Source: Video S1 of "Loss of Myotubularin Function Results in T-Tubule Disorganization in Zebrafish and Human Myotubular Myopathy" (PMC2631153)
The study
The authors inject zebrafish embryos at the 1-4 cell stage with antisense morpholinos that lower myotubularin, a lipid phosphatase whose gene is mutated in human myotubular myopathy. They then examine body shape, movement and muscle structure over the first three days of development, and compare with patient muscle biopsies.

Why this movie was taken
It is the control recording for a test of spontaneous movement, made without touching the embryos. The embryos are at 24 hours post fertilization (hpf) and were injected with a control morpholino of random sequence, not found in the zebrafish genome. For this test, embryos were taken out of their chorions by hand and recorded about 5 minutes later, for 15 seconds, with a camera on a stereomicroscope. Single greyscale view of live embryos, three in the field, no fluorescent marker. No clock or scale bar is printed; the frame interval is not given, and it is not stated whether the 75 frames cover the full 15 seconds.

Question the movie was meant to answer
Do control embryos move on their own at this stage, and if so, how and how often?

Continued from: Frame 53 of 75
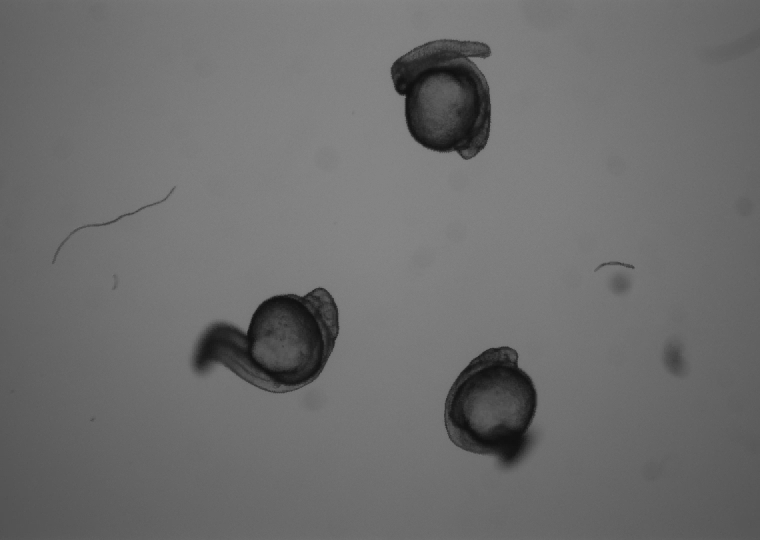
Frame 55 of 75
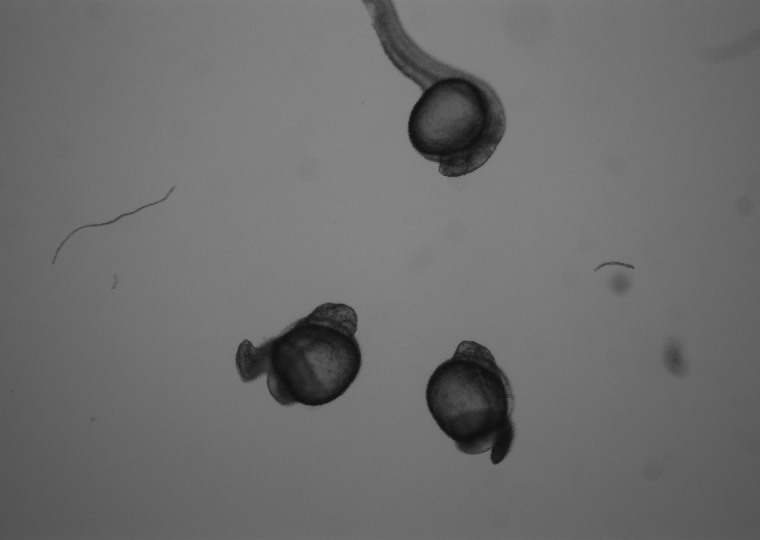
The upper control embryo's trunk muscle is releasing its latest coil. Its trunk opens first while the caudal tail still arcs over with a hooked tip, and a frame later the tail has swung out to near full length. This release takes two frames, whereas its previous coil opened within one, so relaxation speed varies even within one animal, probably with how long motor drive outlasts the peak or how much the opposite side assists.

The lower two embryos' spinal networks fire together meanwhile. The lower-left one kinks its trunk just behind the yolk while the tail still trails in an S, then doubles up, the same trunk-first order as before. This comes about three frames after its last coil, shorter than usual. The lower-right one rolls in the same frame with its hook-tipped tail also in an S, and a frame later the tail is tucked beside the yolk, about four frames after its previous coil. Two animals thus show the trunk bending before the tail follows, although drag could hold the tail back in both. The lower-right trunk now lies along the other side of the yolk while its head points the same way, so it has probably rolled toward its opposite flank, and side-to-side comparison is unsafe here.

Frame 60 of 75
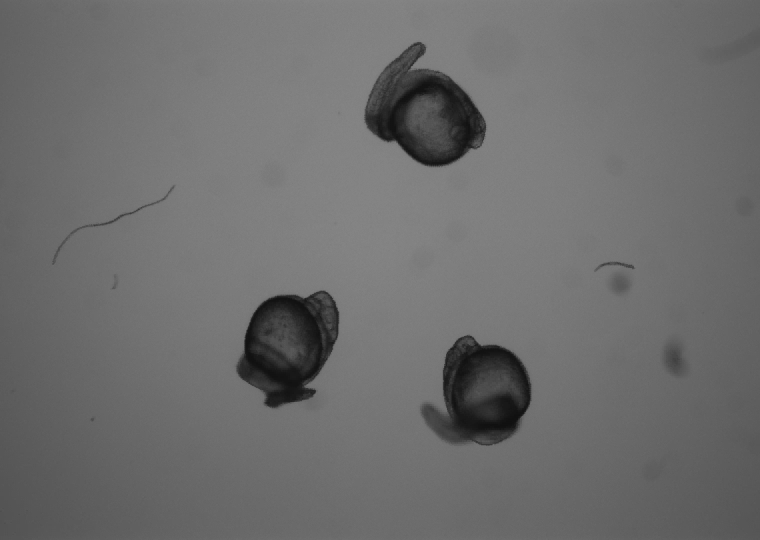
The lower two control embryos' spinal networks each drive a coil that begins in the trunk. The lower-right embryo unfolds over two frames, then rolls and kinks behind the yolk while its tail trails in an S-shape, and a frame later the tail is tucked in. The lower-left embryo goes through the same steps one frame behind. The repetition of this sequence in both animals strengthens the case for rostral-to-caudal recruitment, although drag could still bend the lagging tail. Both probably turn toward their other flank.

The upper embryo coils and holds for two frames, straightens within one, rests, then folds again four frames after the first coil began. Its head dips out of focus in the first coil but swings into view across the yolk in the second, repeating the pattern of its previous pair on the same flank. That makes alternating left-right bursts the likeliest reading, without showing the muscle that contracts.

The embryos now fire lower-right, lower-left, then upper, a changed order that argues against a fixed leader, though water coupling between neighbours remains possible.

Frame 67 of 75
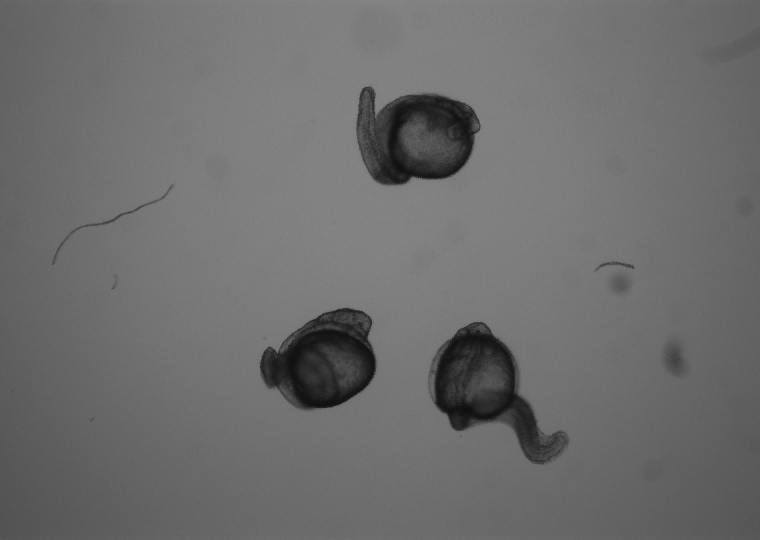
The upper control embryo's spinal network fires two full coils in this interval. After holding its fold for a frame and opening with the tip last, it bends again, and by frame 64 its tail is tightly doubled against the yolk with the head dipped out of focus. It straightens over two frames, the tip again last, then folds in one frame while the head swings back into view across the yolk. The two folds are equally tight but opposite in head turn, with the same flank facing us between them, so alternating sides become more plausible still. Rests have shrunk to one frame, without visible loss of strength.

The lower-right embryo does not extend for about six frames, but neither does it hold still. Its tail, out of focus beside the yolk at first, crosses to the other side and tucks in there for two frames, then returns out of focus, all with the head and yolk nearly motionless. Repeated bursts, perhaps on alternate sides, fit this better than one prolonged contraction. It then rolls with its tail in an S, probably starting another coil.

The lower-left embryo extends, kinks its trunk with the tail trailing, and tucks in a frame later; its tail then passes under the yolk, sweeps out over its back and is redrawn.

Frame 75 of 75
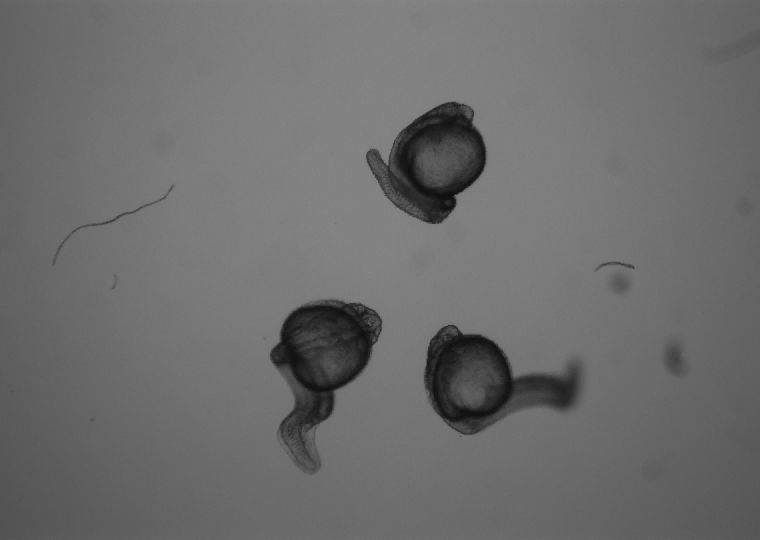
The control embryos' spinal networks keep firing to the end, and trunk muscle still makes full bends. The lower-right embryo's S-shape resolves into a tucked tail a frame later, so that pose was a new coil. It then extends, kinks and tucks again about four frames later. The upper embryo also bends its trunk before its tail folds in. Rostral-to-caudal recruitment regains support, though drag remains possible.

The upper embryo's head dips in one coil and swings into view in the next, as in every earlier pair, and its flank never changes, so its sides very probably alternate. Its resting body has by now pivoted through almost a full turn since the start, always in the same direction, probably because the two kinds of bend push unequally. The lower-left embryo sweeps its tail over its back about every three frames while its body stays nearly still, then rolls and kinks.

All three therefore move spontaneously, often every three to five frames. If 75 frames span 15 seconds, the upper embryo bends about 1.4 times per second. Other work reports at most about one per second near 20 hpf (PMC8492062) and about 0.09 at 24 hpf (PMC3917250), so this is unexpectedly fast; recent dechorionation, younger embryos or different frame timing could explain it.

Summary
Electrically coupled spinal neurons are known to generate spontaneous bursts at this age. Motor neurons then release acetylcholine, muscle excitation triggers internal calcium release, and trunk muscle shortens. The movie shows only the resulting bends. By frame 3, all three control embryos were moving without visible touch. The upper embryo folded its tail against the yolk at frames 12, 16 and 20, shortened its interval to three frames between frames 24 and 33, then returned to about four from frame 37, with occasional three-frame intervals later. Its folds came in two forms that took turns throughout, one with the head dipped out of focus and one with the head turned into view, while the same flank faced the viewer at each rest. Opening took from one to several frames, so notochord recoil, lasting motor drive and opposite-side muscle probably contribute in varying proportions. The lower embryos coiled on similar but shifting schedules, usually rolling onto the other flank with each coil. All three started together near frame 24 and nearly so at 40-41, then fell out of step (frames 27-30, 45 and 49-52), which favours separate rhythms. Full bends continued to frame 75, without visible fatigue. Times remain frame counts because the interval is unknown.

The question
Yes, the control embryos move on their own. They make repeated, forceful whole-trunk coils that fold the tail and often roll the body, separated by brief extensions. The movie answers whether they move clearly, and how they move mostly: frames 1-3, 12-20 and 48-60 show coiling and release, while frame 75 shows continued activity. How often is answered only partly. The upper embryo began 20 folds between frames 4 and 74, on average 3.7 frames apart, about 1.4 per second if 75 frames span 15 seconds. Other work gives a peak near 1 Hz at about 20 hpf (PMC8492062) and about 0.09 Hz at 24 hpf (PMC3917250), so these embryos are unusually active or the frame timing differs. The unknown interval and possible missed coils prevent a firm rate. This control alone says nothing about the effect of lowering myotubularin.

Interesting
1. Successive coils probably alternate sides. In the upper embryo every fold with the head dipped was followed by one with the head turned into view, for example frames 12, 16 and 20, 49 and 52, and 64 and 67, without a change of flank. Double coils, one to each side, are known at about 24 hpf (PMC8492062), but here the turn-taking runs on as an evenly spaced series. Confidence is moderate to high in the alternation of posture, moderate in the cause, because the contracting muscle is not seen. High-speed dorsal imaging of head-restrained embryos, with and without strychnine to block glycinergic inhibition, would test this.

2. Muscle may be recruited from trunk to tail. In the two lower embryos the trunk kinked and the body rolled while the tail trailed in an S, and the tail was drawn in a frame later in nearly every case (22 of 23, for example frames 12-13, 43-44 and 58-60); at frame 17 the lower-left one reopened instead. Confidence is moderate; drag could cause the lag. Calcium imaging along the muscle segments, with movement blocked downstream of calcium release, would separate recruitment from drag.

3. Some coils follow one another without full extension. The lower-right embryo (frames 59-66) and lower-left embryo (frames 64-74) swept their tails from side to side about every three to five frames while head and yolk stayed nearly still. The upper embryo instead straightened between coils and pivoted through almost a full turn. Repeated, perhaps alternating, bursts with little reaction torque could explain the sweeps. Confidence is high in the movement but low in the cause. Paired motor-neuron and muscle recordings would help; timed recordings after dechorionation would test whether handling contributes.

